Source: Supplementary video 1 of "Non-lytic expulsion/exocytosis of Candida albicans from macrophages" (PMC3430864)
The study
The authors use live-cell video microscopy to follow individual encounters between the fungus Candida albicans, which can grow as yeast or as hyphae, and cultured macrophages of the mouse line J774.1, and ask what becomes of both cells.

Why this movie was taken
It is one of three example encounters; the cell to follow is the macrophage in the centre. Single panel, fluorescence over a grey transmitted-light image. Green is FITC, which labelled the surface of the C. albicans cells before they were added (3 fungi per macrophage). Red is Lysotracker Red in the medium, a dye for acidic compartments, seen in the macrophages. The strain is probably the control strain NGY152, but it is not stated for this video. Filmed at 37 °C on a DeltaVision microscope, one image per minute; the printed clock runs from 0 to about 4 h 37 min. Many movie frames are repeats (about 280 distinct). Scale bar 10 µm.

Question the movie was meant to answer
What happens to the central macrophage and to the fungal cells it meets over the recording?

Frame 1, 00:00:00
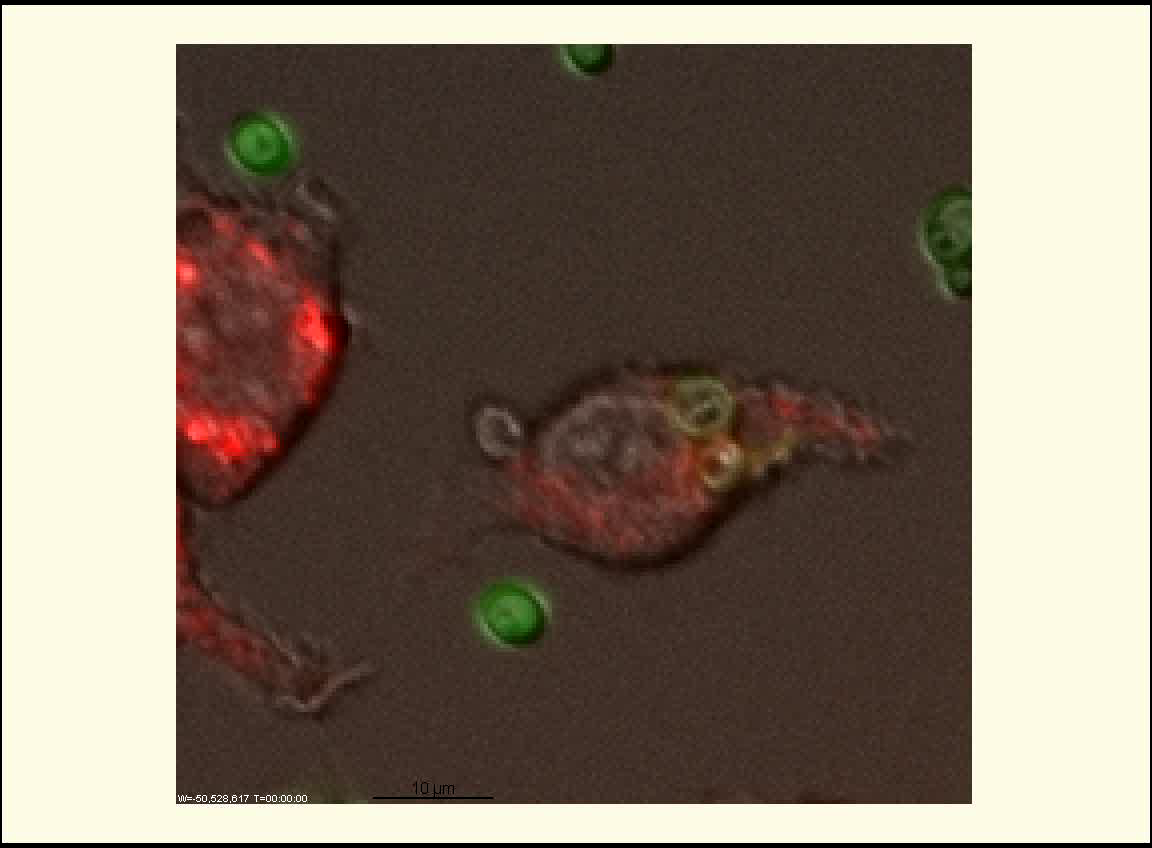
This is a contest between a professional phagocyte and a fungus that can change shape. J774.1 macrophages recognise sugars of the yeast wall, wrap the cell in an actin-driven cup and seal it in a phagosome, which normally acidifies as it fuses with late endosomes and lysosomes. From other work, *C. albicans* can survive this and switch to hyphae that stretch or pierce the host. FITC marks only the wall present at labelling, so new buds or hyphae should be unlabelled; Lysotracker reports acidic compartments.

At the start, the central macrophage is spread and polarised, with a tapering extension at one end and a large, Lysotracker-free oval that is probably its nucleus. Its acidic compartments are fine and scattered, weaker than the clustered ones in the neighbouring macrophage. Several yeasts are still free, brightly FITC-labelled and without hyphae; one lies just beneath the central cell, and one at the field's edge appears to carry a bud.

The central macrophage has probably already eaten: two rounded bodies at the base of its extension, one about yeast-sized, carry weak FITC beside Lysotracker signal. Acid dims FITC, so they may be yeasts in acidified phagosomes, though a single image cannot prove internalisation. The unlabelled ring at the opposite end could be a bleb or ruffle.

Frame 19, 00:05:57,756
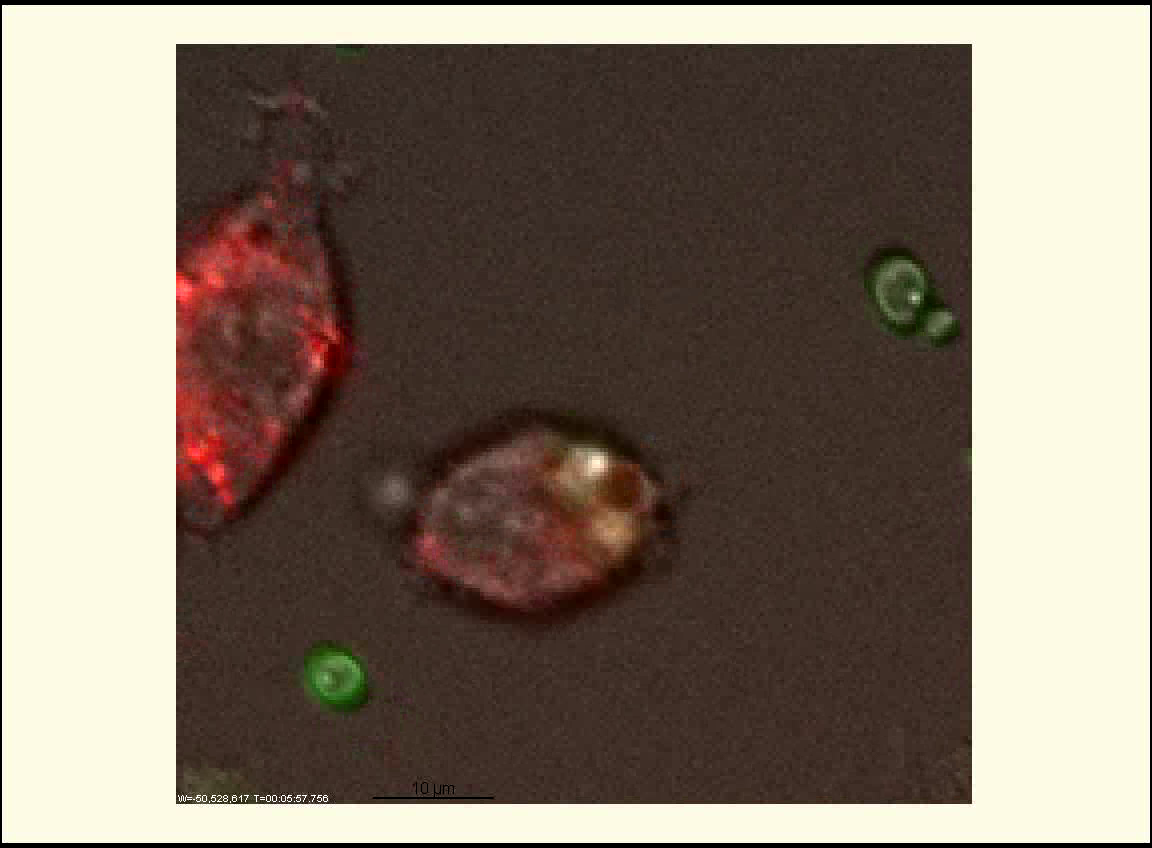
The central macrophage is crawling away from its tapering end, which now reads as a trailing tail, probably pulled in by actomyosin contraction. The tail shortens within about two minutes and is absorbed by four, leaving a compact oval cell roughly 10 µm from its starting place. Lysotracker-positive cytoplasm briefly ruffles at the front, toward the free yeast. This could be chemotaxis, but the yeast drifts away faster and escapes contact.

The two weakly FITC-labelled bodies travel with the macrophage and stay in its rear, strengthening the case that they are engulfed yeasts. Their whiter glint is probably refocusing as the cell thickens, so it does not show further acidification. A rounded dark compartment beside them may be a vacuole.

The unlabelled sphere outside the front persists throughout, so a transient bleb or ruffle now seems less likely than an attached body. The neighbouring macrophage withdraws its lower process and extends a ruffling one upward, where a yeast had been before leaving the field. No hyphae are visible yet.

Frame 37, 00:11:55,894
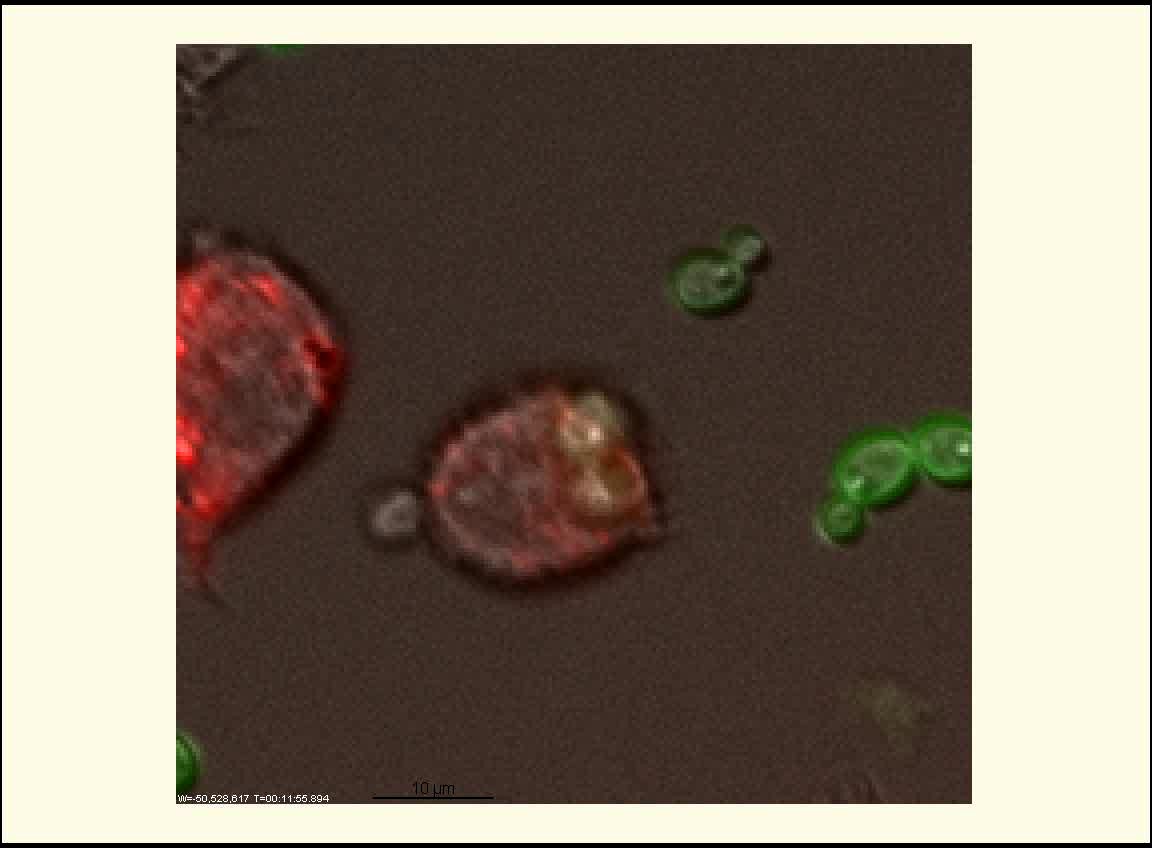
The central macrophage has stopped crawling and rounds up in place, carrying its probable meal. Both weakly FITC-labelled bodies stay together in its former rear without brightening steadily in Lysotracker, so this interval gives no sign of further acidification. The dark compartment beside them remains distinct for about four minutes, then fades; it may have shrunk or left focus. By 12 minutes, that side pushes out a small point, perhaps the start of a new front.

The free yeasts are not being hunted down. A budded yeast tumbles inward, a FITC-bright chain enters and the lower yeast leaves, all moving the same way, so flow in the medium probably carries them. The buds carry FITC, suggesting they had at least begun before labelling, and no hyphae are visible.

The neighbouring macrophage sends acidic vesicles into its upper process, near a passing yeast, but withdraws it after ten minutes without visible capture and extends a lower one. The unlabelled sphere stays beside the central cell, uningested.

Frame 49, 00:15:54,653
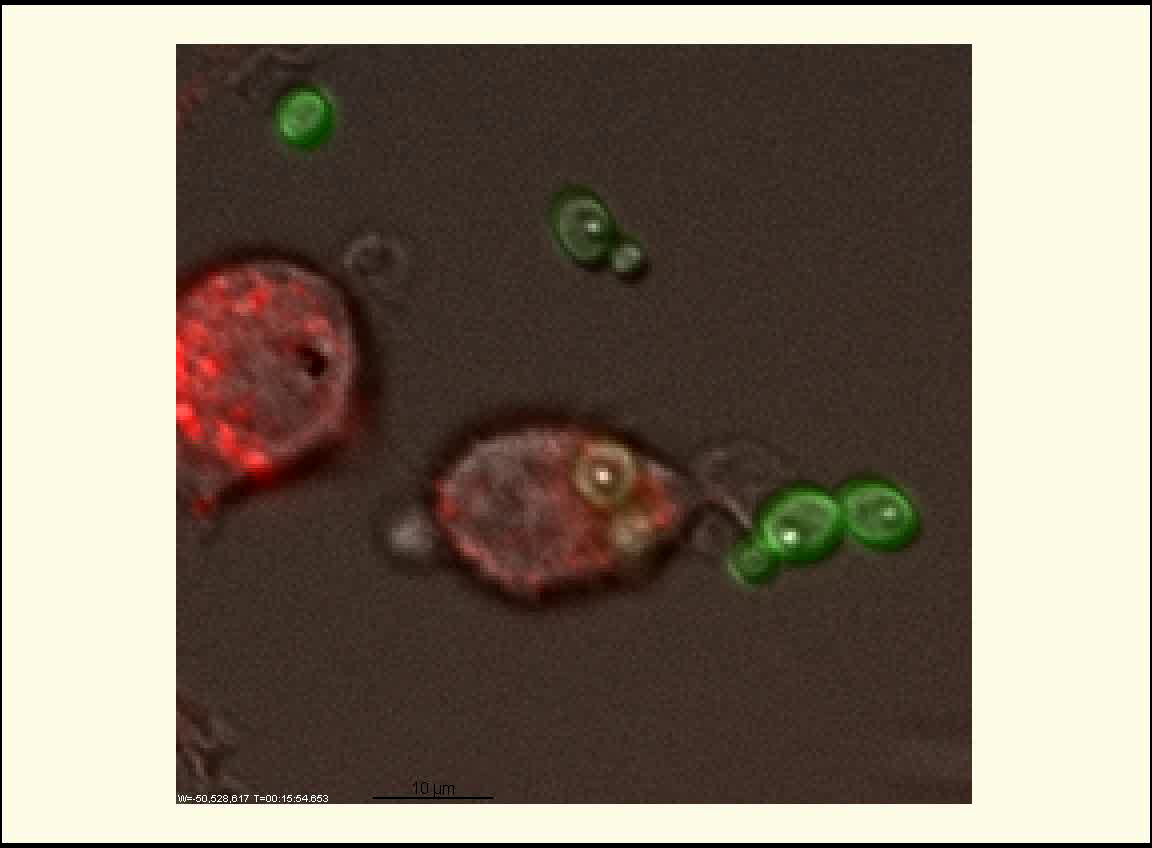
The central macrophage reverses its polarity and reaches for a second meal. The side holding the engulfed bodies, formerly its rear, sends out thin, curved ruffles within a minute, and the cell body then tapers that way. These sheets lack Lysotracker signal, as expected for actin-filled membrane without vesicles. By about 15 minutes they have lengthened to the FITC-bright chain, and one strand now appears to touch its bud end.

The chain came partway by itself, then stopped approaching while the other budded yeast kept drifting. Its approach stalled before clear contact, so tethering is possible but unproven. Soluble fungal cues could have oriented the ruffles, though chance protrusion would look similar. Nothing has been engulfed.

One internal body again shows a round, weakly FITC-labelled outline, as it did at the start, which fits a swallowed yeast; no hypha emerges. The neighbour extends a thin process that becomes a ring-like ruffle, perhaps a macropinocytic cup, with no yeast in it. The black spot now over its cytoplasm lay at its outer margin about a minute into the recording and has barely moved since, so it is more likely an opaque particle that the cell covers or carries than a vacuole.

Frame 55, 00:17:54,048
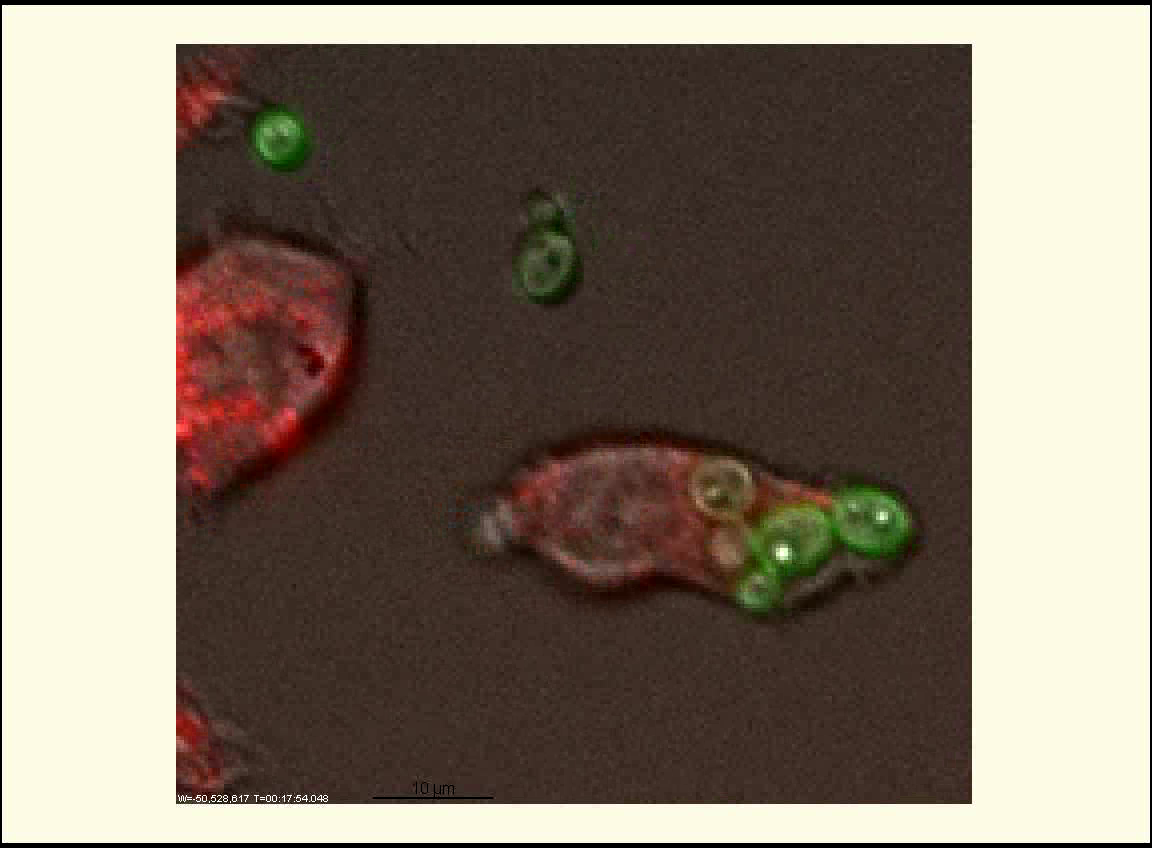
The central macrophage is now engulfing the FITC-bright chain, moving its body onto the prey rather than reeling it in. The fungi barely shift while the cell's trailing edge advances about 6 µm. Within a minute the thin ruffles give way to a necked lobe filled with Lysotracker-positive cytoplasm, and a fine membrane arc appears beyond the middle yeast. A minute later the neck has broadened, and the margin runs from the bud around toward the far yeast. This fits an actin-driven phagocytic cup and strengthens the case for tethering, but closure around the far yeast is unproven. The chain's FITC remains bright, so there is no sign of acidification yet.

The two earlier bodies move forward with the cytoplasm, as internal cargo would, while the unlabelled sphere trails at the rear.

The neighbour's ring-like ruffle collapses empty as its edge spreads that way. At the field's edge, another macrophage extends a thin process that reaches, or nearly reaches, a single yeast.

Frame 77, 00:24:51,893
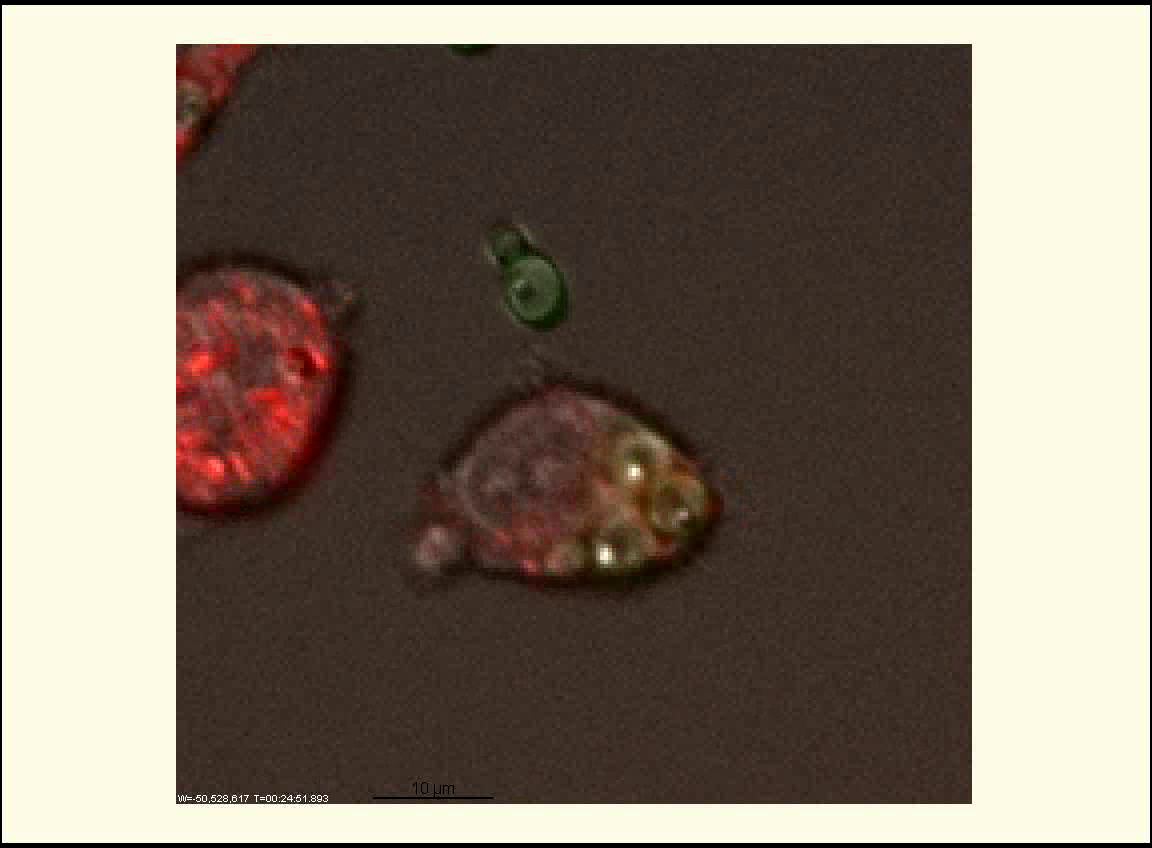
The central macrophage has swallowed the chain and probably begun acidifying its phagosome. By 19–20 minutes its margin lies beyond both yeasts and the bud, and the cell shortens, folding the chain inward. FITC stays bright until about 22 minutes, then falls sharply along the whole chain by 24. Bleaching is unlikely because the free budded yeast remains labelled. Proton pumping after sealing would quench FITC this way, and the near-simultaneous loss suggests a shared phagosome or phagosomes maturing together. Lysotracker-positive cytoplasm surrounds the chain, but discrete lysosome fusion is not resolved. The chain now matches the earlier weakly labelled body, supporting that one as an older meal.

The macrophage at the field's edge repeats the sequence: it draws in its single yeast by about 24 minutes, and FITC drops within a minute.

The neighbour's ruffles reach toward the budded yeast, then retract without capture. The central cell now raises a small ruffle on that side. No hyphae are visible; dimming does not prove killing.

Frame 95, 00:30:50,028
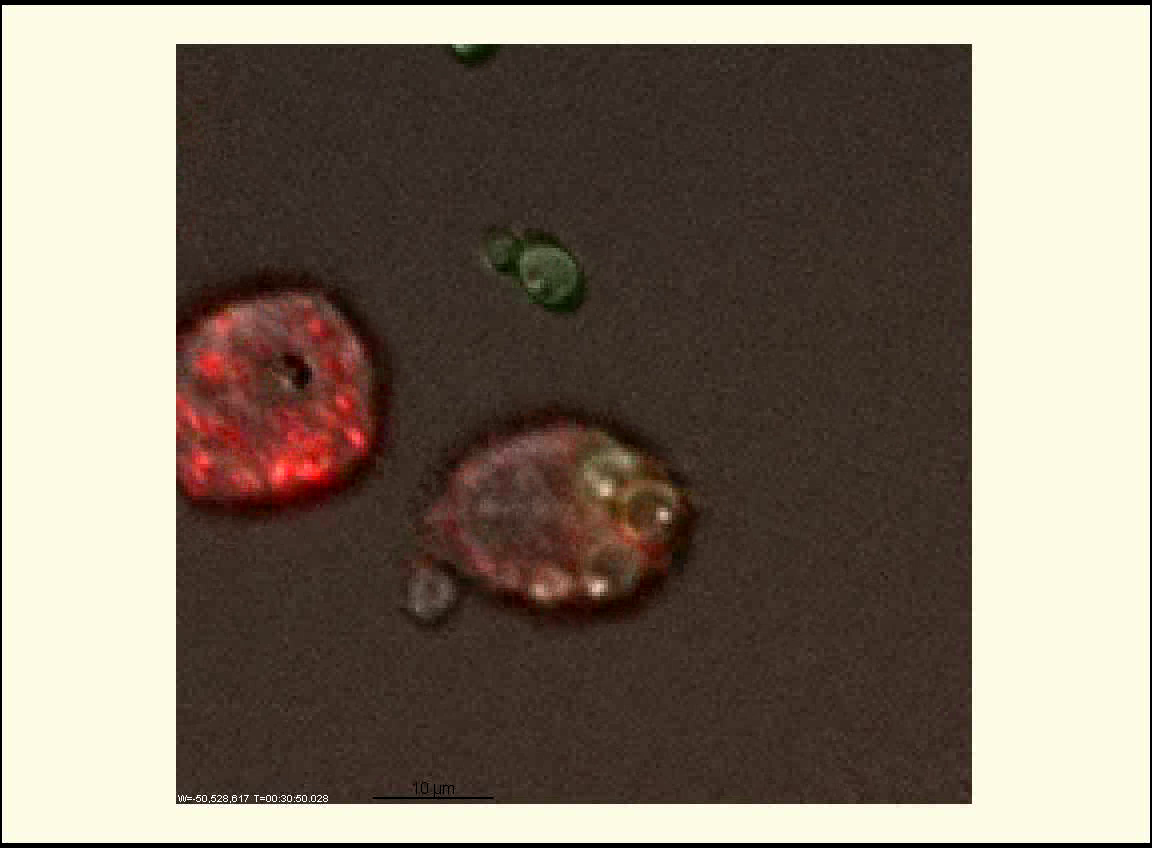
The central macrophage has turned from capture to processing its meal. It still probes once more: by about 26 minutes its small ruffle has grown into long, thin strands toward the budded yeast, but they are gone a minute later without evident contact. The end holding the prey tapers, then rounds back into a compact oval, with the swallowed fungi packed together opposite the nucleus, where paired nucleoli are visible.

Weak FITC around the fungi fades further, while the free budded yeast stays bright, consistent with phagosomes that remain acidic. Lysotracker signal concentrates between the fungi until about 29 minutes, then becomes less conspicuous. Acidic vesicles probably gather and may fuse there, but no lasting bright rim proves it. The fungi remain rounded, with no hyphae, though they could still be alive.

The neighbour shifts toward the central cell, extending only brief, fine processes. The edge macrophage carries its meal out of view. The unlabelled sphere remains beside the central cell, uningested.

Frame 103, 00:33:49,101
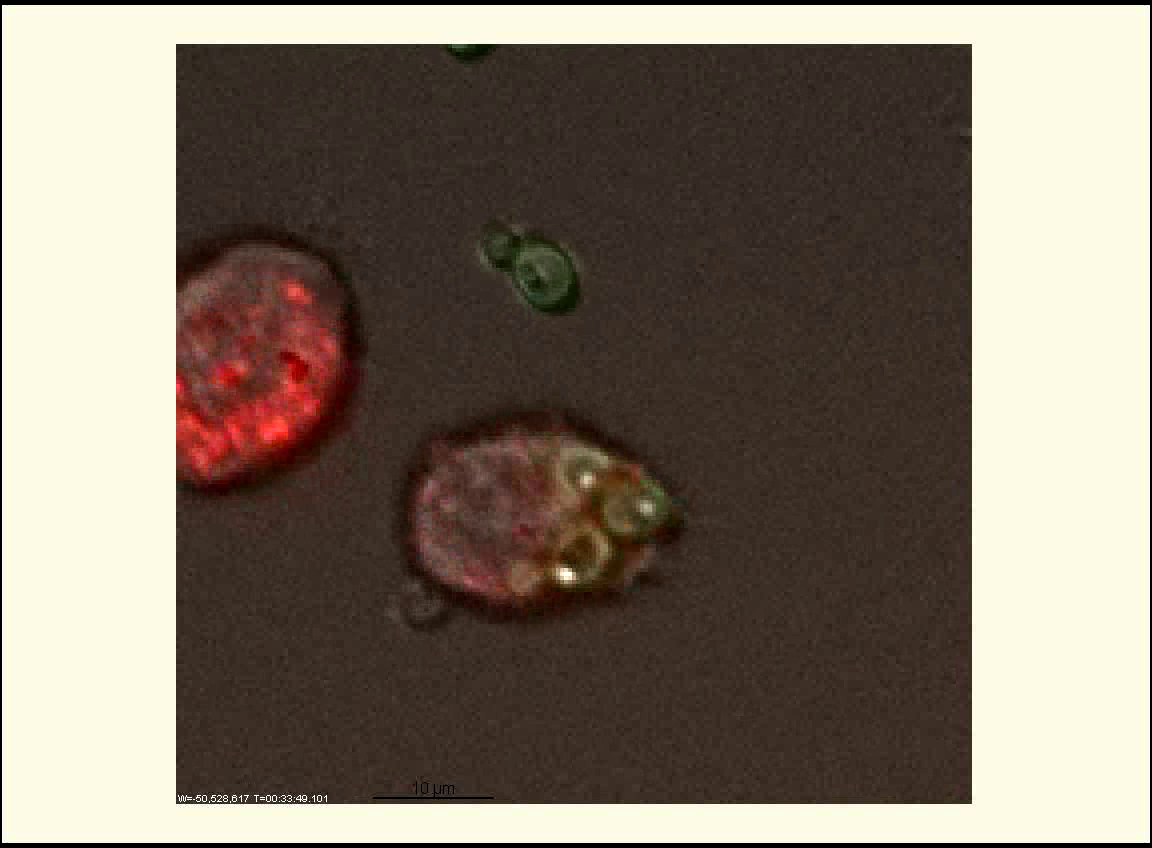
The central macrophage holds its meal while slowly changing direction. The small point at its nuclear end is absorbed within a minute, that end becomes broad and smooth, and the cell creeps about 2 µm that way. The fungi follow in a narrowing end, which probably acts as the rear, though fine protrusions appear beside it in the last minute.

The swallowed yeasts remain round and show no hyphae. Their outlines sharpen at the end, and the outermost one looks slightly brighter in FITC. That could mean a small rise in phagosomal pH, but refocusing as the cell tapers is just as likely.

The neighbour polarises, advancing about 4 µm at its upper margin while its acidic vesicles concentrate toward the opposite side. The black particle overlapping its cytoplasm takes on a Lysotracker tint, most simply because labelled vesicles move over or under it; this says nothing about a compartment acidifying. The free budded yeast stays FITC-bright with no clear growth. The unlabelled sphere moves with the central cell's edge, which supports attachment, and fades at the end, perhaps slipping out of focus.

